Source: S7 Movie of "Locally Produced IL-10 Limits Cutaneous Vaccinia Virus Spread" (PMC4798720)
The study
The authors infect the ear skin of mice with recombinant vaccinia virus (VV) by bifurcated needle, image the skin of living, anaesthetised animals by multiphoton microscopy, and ask how the cytokine IL-10 and immune cells in the tissue relate to the infection.

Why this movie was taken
It is part of the description of CCR2+ monocytes in infected skin. The mouse is a heterozygous CCR2-RFP knock-in (RFP in place of one CCR2 copy). Red: CCR2-RFP monocytes. Green: eGFP made by the virus VV-NP-S-eGFP, marking infected cells; the protein is described as nuclear-targeted. Blue: dermal collagen (second harmonic signal). Red and green overlap appears yellow. Single panel; each frame is a maximum intensity projection of a z-stack. A white circle follows one cell chosen by the authors. Day 7 after infection (frame label; the caption gives both day 6 and day 7). The clock runs from 00:00 to 57:00 (minutes). Scale bar 10 µm.

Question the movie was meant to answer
How do the virus-driven green signal and the red CCR2-RFP signal relate in individual cells, and how do these cells behave over about an hour?

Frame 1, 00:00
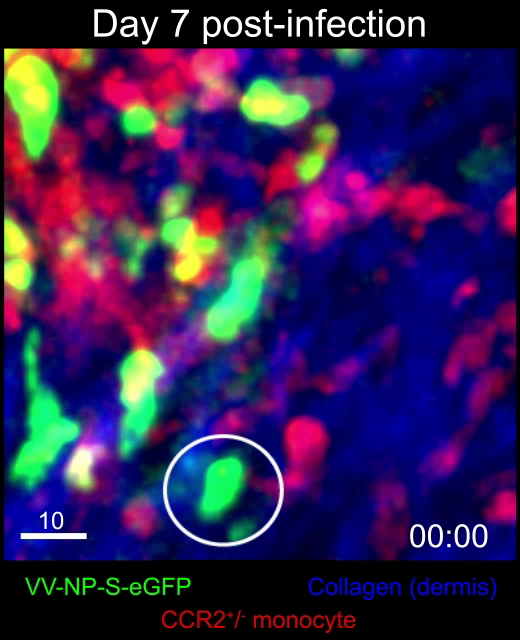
Vaccinia-infected ear skin is a week into infection here, with infected cells and recruited leukocytes mixed at the edge of collagen-rich dermis. Vaccinia replicates in the cytoplasm, and eGFP made from its genome marks cells that have expressed viral genes. In other work on vaccinia in the mouse ear, monocytes are the main infiltrating myeloid cells through day 7 (PMC3213107). These heterozygous mice keep one working CCR2 copy, but most of their NK cells and a few T cells also make RFP (PMC2965160), so RFP+ cells here are probably, not certainly, monocytes.

CCR2-RFP cells are packed together on one side of the field, while scattered, often elongated ones lie among the collagen, probably shaped by the fibres. Infected cells sit mainly in and beside the dense infiltrate, as rounded or elongated bodies mostly 5–15 µm long. One extends a thin eGFP-filled process and a shorter pointed side arm, so the reporter is apparently not confined to its nucleus.

Several bodies carry both signals, consistent with infected monocytes, but a monocyte lying above or below an infected cell would look the same in this projection, and engulfed eGFP is also possible. Others, including the circled cell, show eGFP without RFP. They may be infected stromal or epithelial cells, or monocytes that lost CCR2 expression during differentiation or infection.

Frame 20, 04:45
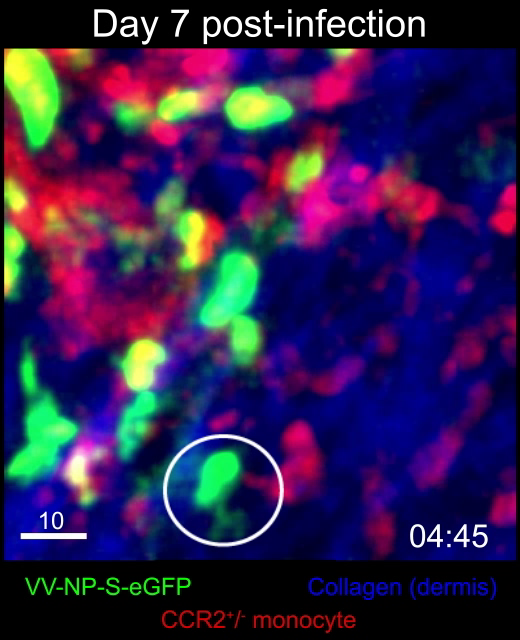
Some eGFP-carrying cells are mobile within minutes while infected cells beside them stay anchored. A small eGFP body begins to protrude beside the large infected cell at the infiltrate edge by about 01:30, and by 04:45 it is a distinct rounded neighbour. It carries weak RFP, which the large cell lacks over most of its body, so it is more likely a motile leukocyte emerging from beneath than a fragment being shed, although background from nearby RFP+ cells could add to it. Another eGFP body appears among the monocytes above, probably by moving into the imaged volume, since new viral expression would hardly make it bright in 90 seconds.

One elongated body I treated as a single cell now looks like two: its upper part, with RFP, has pulled apart from an eGFP-only lower part. In the central cluster, eGFP lobes consolidate into one narrow body with RFP overlap, flanked by an RFP-only cell, so contact or engulfment remains possible.

The circled cell and the one with a process barely move, and the circled cell still lacks RFP, with only a dim eGFP patch along its side away from the infiltrate.

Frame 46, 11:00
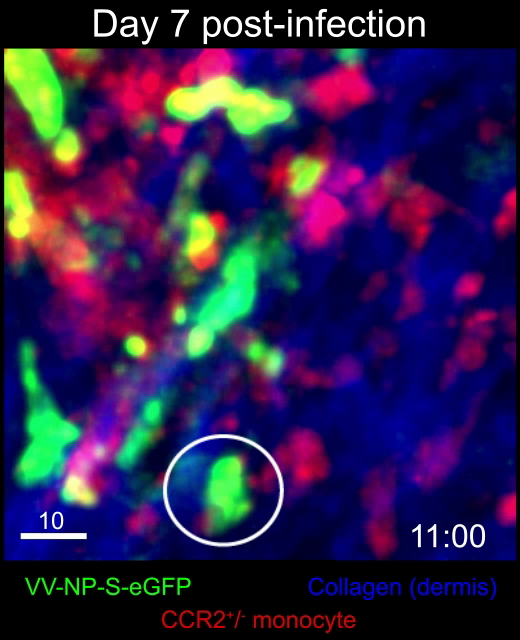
A second cell has arrived at the circled infected cell. From about 07:00 a body carrying both RFP and eGFP appears on its side away from the infiltrate, where only dim eGFP lay before, and by 11:00 the RFP reaches along much of the infected cell, which keeps its place and, wherever still uncovered, remains RFP-negative. This looks like a CCR2-RFP+ leukocyte climbing along an infected cell from another depth. It has eGFP when first clearly seen, from infection, uptake or overlap.

Other eGFP-carrying cells crawl too. The body carrying both signals, which had parted from its eGFP-only neighbour, changes shape by 08:00, forks by 09:00 and reaches the large infected cell by 11:00, about 9 µm away. That pace, roughly 3 µm/min, suits amoeboid leukocyte migration. The eGFP-only part stays behind, supporting two separate cells. A small rounded double-positive body is also left, probably a detached rear fragment or apoptotic-like body.

The small body beside the large cell moves away and splits into two lobes; weak RFP travels with them, favouring a leukocyte over a shed fragment. Two double-positive cells near the top come into contact, though projection overlap could mimic this.

In the central pair, the RFP partner shifts beneath the eGFP body but stays attached, favouring sustained contact or one cell. The cell with a process remains anchored.

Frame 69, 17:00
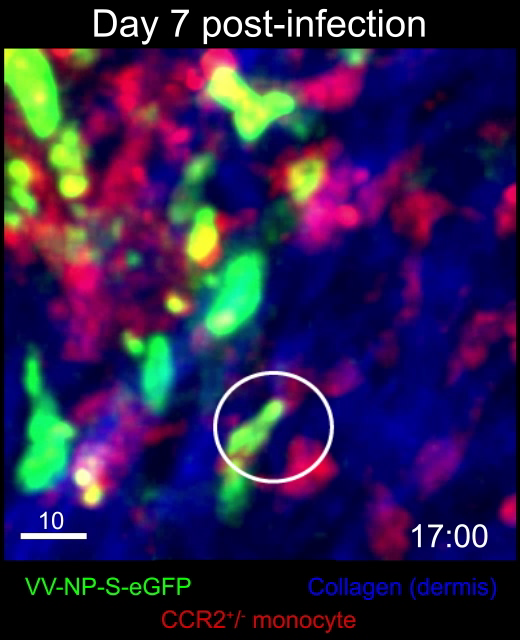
The RFP+ leukocyte in the circle crawls along the anchored infected cell and begins to leave it, carrying eGFP of its own. From about 13:00 it pushes a narrow front toward the collagen, and by 17:00 it is a strand about 12 µm long in which RFP and eGFP share one outline. The eGFP-only infected cell stays where it was, touching the leukocyte's RFP-tinged rear. What could pass for one polarizing cell about 20 µm long is therefore two cells end to end, the motile one RFP+ and the stationary one RFP-negative. The leukocyte's eGFP may come from its own infection or from material taken up; some was there on arrival.

The eGFP-only body I said stayed behind also moves: its two lobes round into one oval that travels about 9 µm. The forked double-positive body can no longer be separated from the large infected cell, through overlap, fusion or uptake. The small two-lobed body disappears soon after 14:00, probably by leaving the imaged depth.

Within the infiltrate, two double-positive bodies become chains of rounded beads, consistent with blebbing or apoptotic breakup, though emergence from deeper tissue is possible. The central pair stays attached.

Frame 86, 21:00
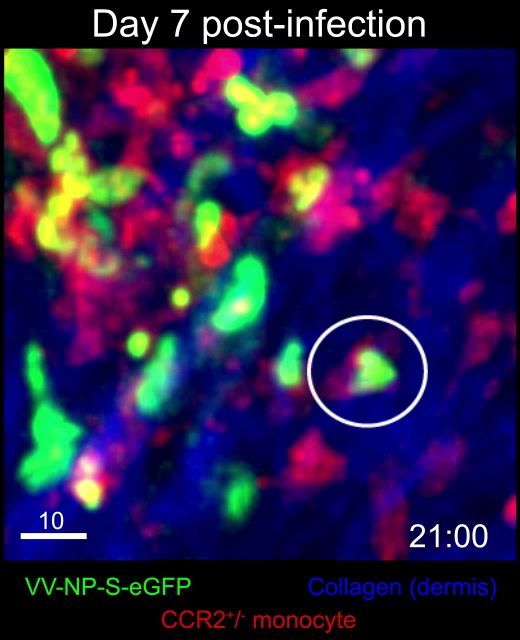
The circled leukocyte breaks contact with the infected cell and crawls away fast, carrying both RFP and eGFP, so it is probably a CCR2+ monocyte. It pulls clear by about 18:00 and becomes compact after 20:00, travelling nearly 20 µm in 4 minutes. Its RFP and eGFP move together away from the RFP-only neighbour it passes, weakening chance overlap; infection or an engulfed eGFP cargo could both explain this.

The RFP-negative infected cell stays near its original place but its eGFP area falls to about a third of its starting value by 21:00, while the process-bearing cell holds steady. Loss of material to the visitor, lysis or a shift in depth could all do this.

A second eGFP body, with weak RFP, appears behind the leukocyte by 20:00, probably from another depth. Within the infiltrate, a double-positive body shifts and joins a beaded one into a chain, more like motile cells meeting than simple breakup. The central pair's overlap shrinks as RFP protrudes from one end, favouring two attached cells. The small round fragments hardly travel, fitting inert debris.

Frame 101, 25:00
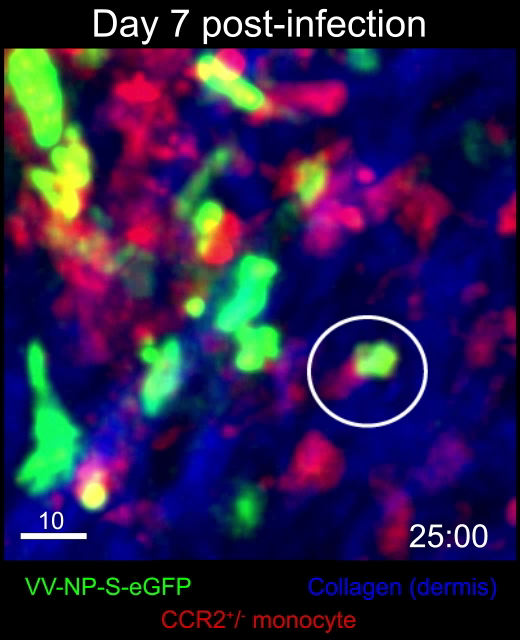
The circled cell pauses, and its RFP now forms a trailing extension of about 5 µm behind the compact eGFP, pointing back along its path. The shared eGFP–RFP body strengthens the case for one CCR2+ leukocyte with eGFP concentrated toward its front, from infection or engulfed cargo. The pause suits the stop-and-go crawling of leukocytes. The infected cell it left keeps fading, to less than a quarter of its starting eGFP area.

The eGFP body that had appeared behind the leukocyte, with weak RFP, is motile too. It rounds into lobes, then around 23:00 jumps several micrometres away from the circled cell and settles against the large infected cell, whose double-positive spot has faded and whose upper end squares off. That contact could be adhesion or overlap.

Within the infiltrate, the beaded chain gathers into a tighter clump, favouring live cells meeting over apoptotic breakup. Near the top, the touching double-positive cells rearrange, and a lobe apparently leaves as a rod remains. One round fragment buds and touches its infected neighbour, so it may not be inert. The central pair remains attached.

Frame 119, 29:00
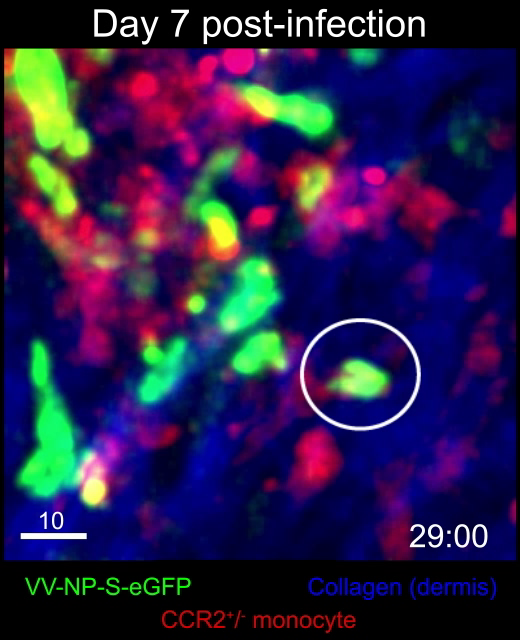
The circled leukocyte is probing rather than migrating. It sends a curved, eGFP-filled front about 8 µm forward by 27:00 while RFP stays behind, then withdraws it and is compact again by late 28:00, with little net travel. RFP remains attached throughout, still supporting one CCR2+ cell, though a close follower is possible. The eGFP-only infected cell it had crawled over fades out of detection in the collagen by about 29:00, through lysis, loss of material or depth change.

Near the top, the rod carrying both signals crawls about 9 µm in 4 minutes, eGFP leading and RFP toward the rear. The RFP-only body ahead shortens and vanishes as it arrives, probably by retraction or overlap.

The central pair now looks less like two attached cells: RFP overlap grows into one smooth capsule, and an RFP-only piece stretches off and separates by late 28:00. This could be one cell shedding a fragment, or engulfment.

Contacts prove brief: the weakly RFP+ body leaves the large infected cell, and the infiltrate clump divides, one lobe staying against the elongated infected cell above.

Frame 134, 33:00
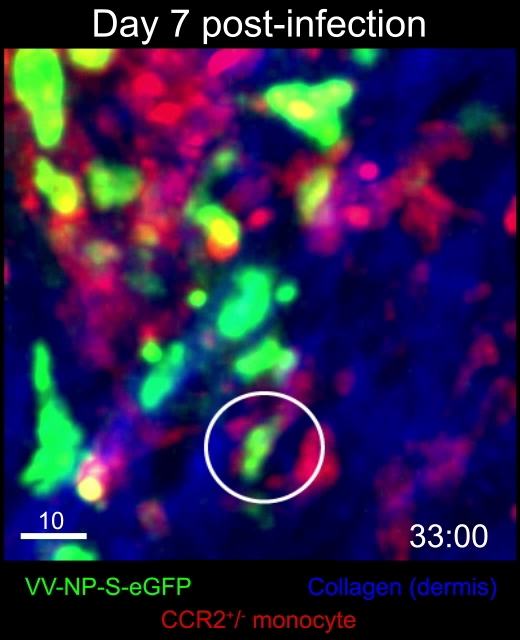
The circled leukocyte reverses and migrates again, heading back toward the side where its RFP had trailed; the former rear has probably become the new front. It extends a thin eGFP-filled tip by about 30:00, covers roughly 15 µm by 31:00, then slows beside an RFP-only cell, which becomes crescent-shaped. Its eGFP is now stretched and patchy, perhaps around a nucleus or vacuoles. RFP lies on both sides, so I can no longer assign it to this cell with confidence, and contact or overlap with neighbouring monocytes is possible.

The lobe against the elongated infected cell detaches around 31:00, travels about 9 µm into the infiltrate and spreads, supporting a live motile cell over debris. Near the top, an arriving eGFP body meets the double-positive rod, forming a three-lobed mass, probably two cells touching or overlapping. The large infected cell buds a fragment about 3 µm wide, separate by 33:00, consistent with blebbing. The central pair and the cell with a process remain anchored.

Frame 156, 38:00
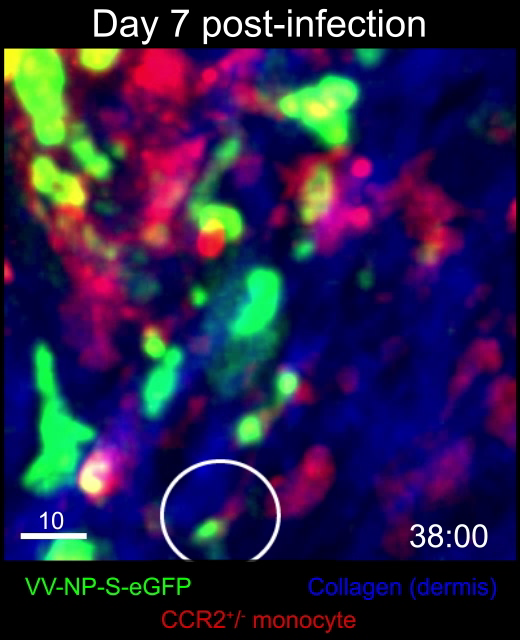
The circled eGFP-carrying cell resumes crawling after holding nearly still until 35:00. By 36:00 it is drawn into a thin, constricted chain, as if squeezing between fibres, and by 37:00 it is compact about 14 µm from its 33:00 position. Its path takes it back across the site where the eGFP-only infected cell had faded. The crescent-shaped RFP-only cell stays behind, so it was a neighbour; a faint RFP strand still trails the small eGFP body, modestly favouring a CCR2+ cell again.

A second eGFP body follows the same way, stretching after 36:00 into two lobes joined by an RFP-tinged bridge, probably a weakly CCR2-RFP+ leukocyte, though overlap is possible.

The spread infiltrate cell narrows and crawls back toward the elongated infected cell. The presumed bleb from the large infected cell travels about 7 µm, favouring a small motile cell or carried cargo. Dim eGFP now surrounds that large cell as a smooth oval, which could be its own cytoplasm around a brighter nucleus, leakage or an underlying cell. In the central pair, RFP separates into a distinct end lobe, reviving the two-cell reading.

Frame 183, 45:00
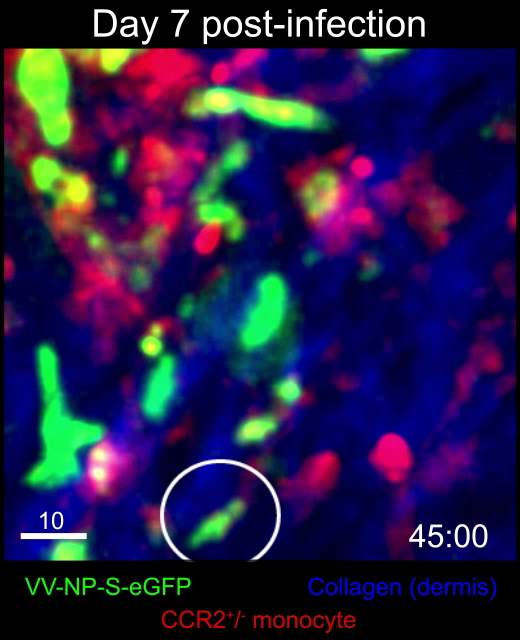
The paired eGFP bodies near the top prove to be two motile cells making a temporary contact. They fork apart by 42:00, and one leaves past the field's edge by 44:00. The double-positive partner then nearly doubles in length to about 20 µm by 45:00, extending toward the infiltrate, as a polarizing leukocyte would, though overlap with a dim neighbour may add length.

The circled compact eGFP body disappears by about 39:00, then an elongated one re-forms there from 42:00 to 45:00. Movement through the imaged depth is more likely than loss and renewed viral expression, but its identity is now less certain. An RFP strand persists in place while eGFP is absent, and eGFP re-forms along it, so either the cell's RFP-bearing part stayed in the imaged depth or the strand is a neighbour.

An RFP-only monocyte pulls out beside the crescent-shaped RFP-only cell from about 42:30, first as small bright pieces that gather into a rounded body by 44:00, so uninfected-looking monocytes are also moving. In the central pair, RFP and eGFP separate more sharply, favouring two attached cells. The process-bearing cell remains anchored, and its side arm, which had shortened earlier, projects again.

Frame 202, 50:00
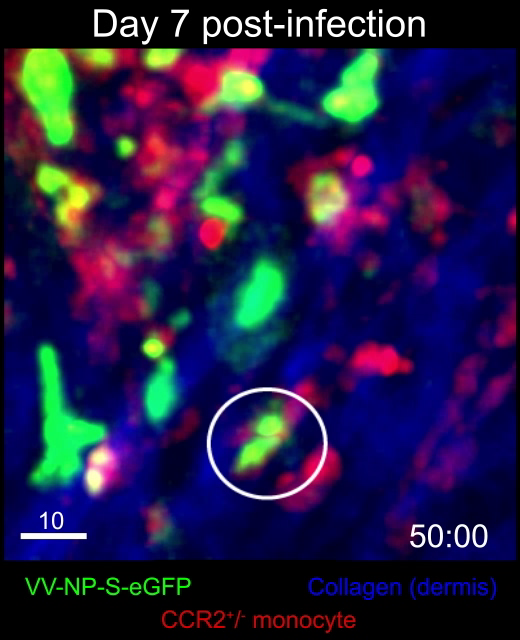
The circled eGFP-carrying cell crawls until it meets another eGFP body, then slows. It covers roughly 9 µm by 48:00, breaking into patchy lobes on the way, but only a few more micrometres by 50:00, when it lies against the body I had described as its follower. RFP overlaps the circled eGFP and moves with it along this path, again favouring a CCR2+ leukocyte, although once the two lobes touch, RFP flanks both and an RFP-only monocyte curves close by. This resembles leukocytes clustering, perhaps around infected material, but chance crowding or overlap remains possible.

Near the top, the stretched double-positive cell gathers its contents toward the infiltrate and becomes compact, leaving a thin, dim eGFP-filled strand, probably a retracting rear. A large eGFP body enters from the field's edge after 48:00, perhaps the cell that left, and stops at the strand's tip.

The rounded RFP-only monocyte elongates and loops through the collagen, mostly at about 5–10 µm/min but covering about 17 µm in the minute before 50:00, if it is one cell throughout, so crawling here does not require detectable eGFP. The central pair and process-bearing cell remain anchored.

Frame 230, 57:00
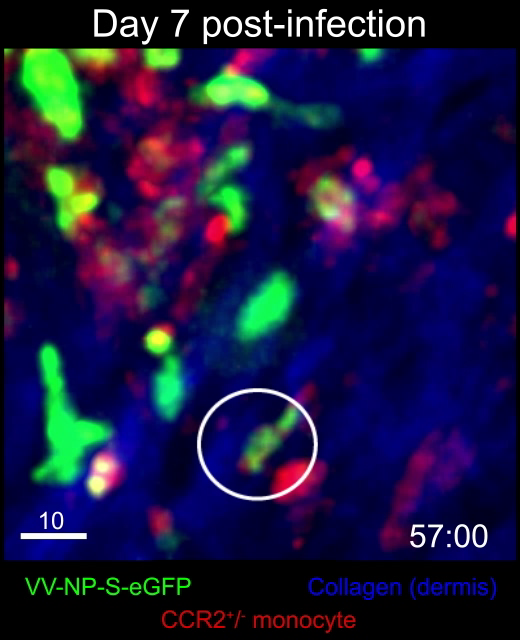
Motile leukocytes keep making brief contacts while the process-bearing infected cell stays anchored to the end. The RFP-only monocyte crosses about 20 µm from 51:00 to 53:00, touches the curved RFP-only cell beside the circle, moves past it and is gone by 57:00, so fast searching again needs no detectable eGFP.

In the circle, the two lobes align by 51:00 into one rod about 10 µm long, making a single deformable cell as plausible as the cluster I described. It then shrinks, dims and becomes a patchy strand with RFP at its ends, probably by sinking out of the imaged depth; lysis is possible.

Near the top, the visiting eGFP body reaches toward the double-positive cell, touches or nearly touches it by 53:00, then leaves by 57:00. The dim strand persists, so it may be a lasting process or another cell rather than a retracting rear. In the central pair, eGFP now curves around the RFP lobe, favouring stable contact between two cells. Across the hour, some double-positive cells are probably motile CCR2+ leukocytes, but infection and uptake of eGFP remain indistinguishable.

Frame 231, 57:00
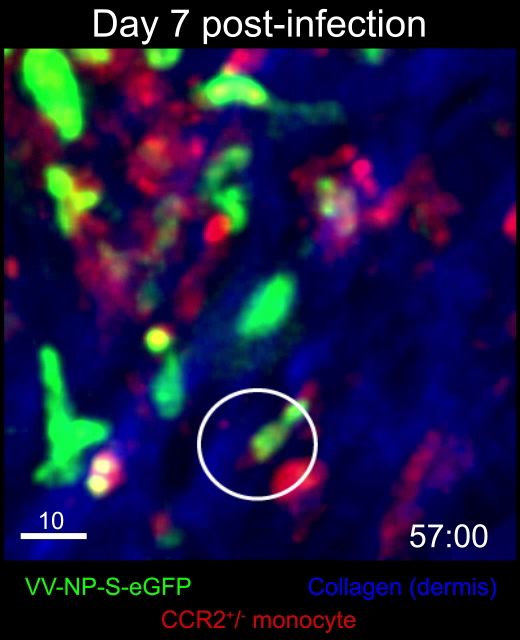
The tissue barely changes over this last step of about 15 seconds: motile cells adjust their shape while the process-bearing and large infected cells keep their positions and outlines, as they have for the hour. This long difference in mobility, rather than the eGFP signal alone, separates the anchored infected cells, perhaps stromal, from the crawling leukocyte-like ones. In other work, skin stromal and epithelial cells support vaccinia's full cycle while haematopoietic cells are infected abortively (PMC11209207), which would fit such a division.

In the circle, the patchy eGFP strand draws together into a smoother body with a narrow neck and smaller lobe, still bordered by RFP at its ends. That slightly weakens lysis as the reason it dimmed and suits a deformable cell lying partly out of the imaged depth, although a change this small could be focus alone. The RFP-only neighbour stays beside it, so the RFP at its ends still cannot be assigned to it with confidence.

The central pair remains in contact. The final state does not resolve whether double-positive cells are infected monocytes, monocytes carrying engulfed eGFP, or overlapping cells.

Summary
Day-7 vaccinia-infected skin holds anchored infected cells among moving leukocytes. Viral eGFP marks infected cells or cells that have taken up their material; CCR2-RFP marks mainly monocytes, packed into an infiltrate and scattered through collagen, though NK and some T cells can carry it too (PMC2965160). The large and process-bearing eGFP cells largely keep their places for the hour and are perhaps stromal. The circle first holds an anchored, RFP-negative infected cell. A leukocyte carrying RFP and eGFP arrives at it about 07:00, crawls along it, leaves by 18:00 and has covered nearly 20 µm by 21:00; the infected cell left behind fades by 29:00. The circled leukocyte pauses and probes until 29:00, reverses, and crawls on until 38:00. Its eGFP disappears by 39:00 and re-forms nearby by 45:00, so its identity is less certain through its final stretch and dimming. Near the top, a double-positive rod crawls between 25:00 and 29:00, elongates by 45:00, then compacts. An RFP-only monocyte loops rapidly between 43:00 and 53:00, so crawling does not require detectable eGFP. Contacts are mostly brief, but the central eGFP–RFP pair stays together throughout.

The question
The movie answers partly. Viral eGFP and CCR2-RFP coincide in some bodies, while others carry only one signal. The best evidence for both in one cell is the circled leukocyte, whose two signals travel together from 18:00 to 29:00 after parting from an RFP-negative infected cell, and the rod near the top from 25:00 to 29:00. The circled case weakens later, when neighbours add RFP and eGFP is lost for several minutes, though both signals move together again at 46:00–48:00. The early circle and the central pair, overlapping at 29:00 but separate at 45:00 and 57:00, show how projection can make two cells look like one. Behaviour is clearer: some eGFP cells crawl, pause and reverse, while others stay anchored. Infection and engulfed eGFP remain indistinguishable.

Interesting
1. The infected cell visited in the circle loses most of its eGFP area after contact, to about a third by 21:00, and is undetected by 29:00, while the process-bearing cell holds steady. The visitor may have taken up material or harmed it; a depth change is also possible, and the visitor already carried eGFP on arrival. Confidence is high for two cells, low for cause. Test: single optical planes, a death dye and a monocyte-restricted viral replication reporter.

2. The process-bearing cell stays anchored but remodels. Its side arm projects at the start, shortens by 25:00, then projects again by 45:00 beside a double-positive body. Vaccinia induces protrusions in cultured cells (PMC5357912), so this may be virus-driven or a response to contact. Confidence is fairly high for the shape change, low for its cause. Test: three-dimensional imaging with a membrane label, comparing uninfected stromal cells.

3. The large infected cell has a compact bright core within a smooth, dim eGFP oval, clear from about 37:00 and fainter by 57:00. The core could be a nucleus holding the nuclear-targeted reporter, with the halo its cytoplasm; leakage or an underlying cell is also possible. Confidence is low. Test: nuclear and membrane labels plus a death dye.

4. The central pair stays in contact all hour while its overlap rises and falls, perhaps from sustained attack, uptake or adhesion. Confidence in lasting proximity is fairly high, in function low. Test: single optical planes and a phagosome marker.

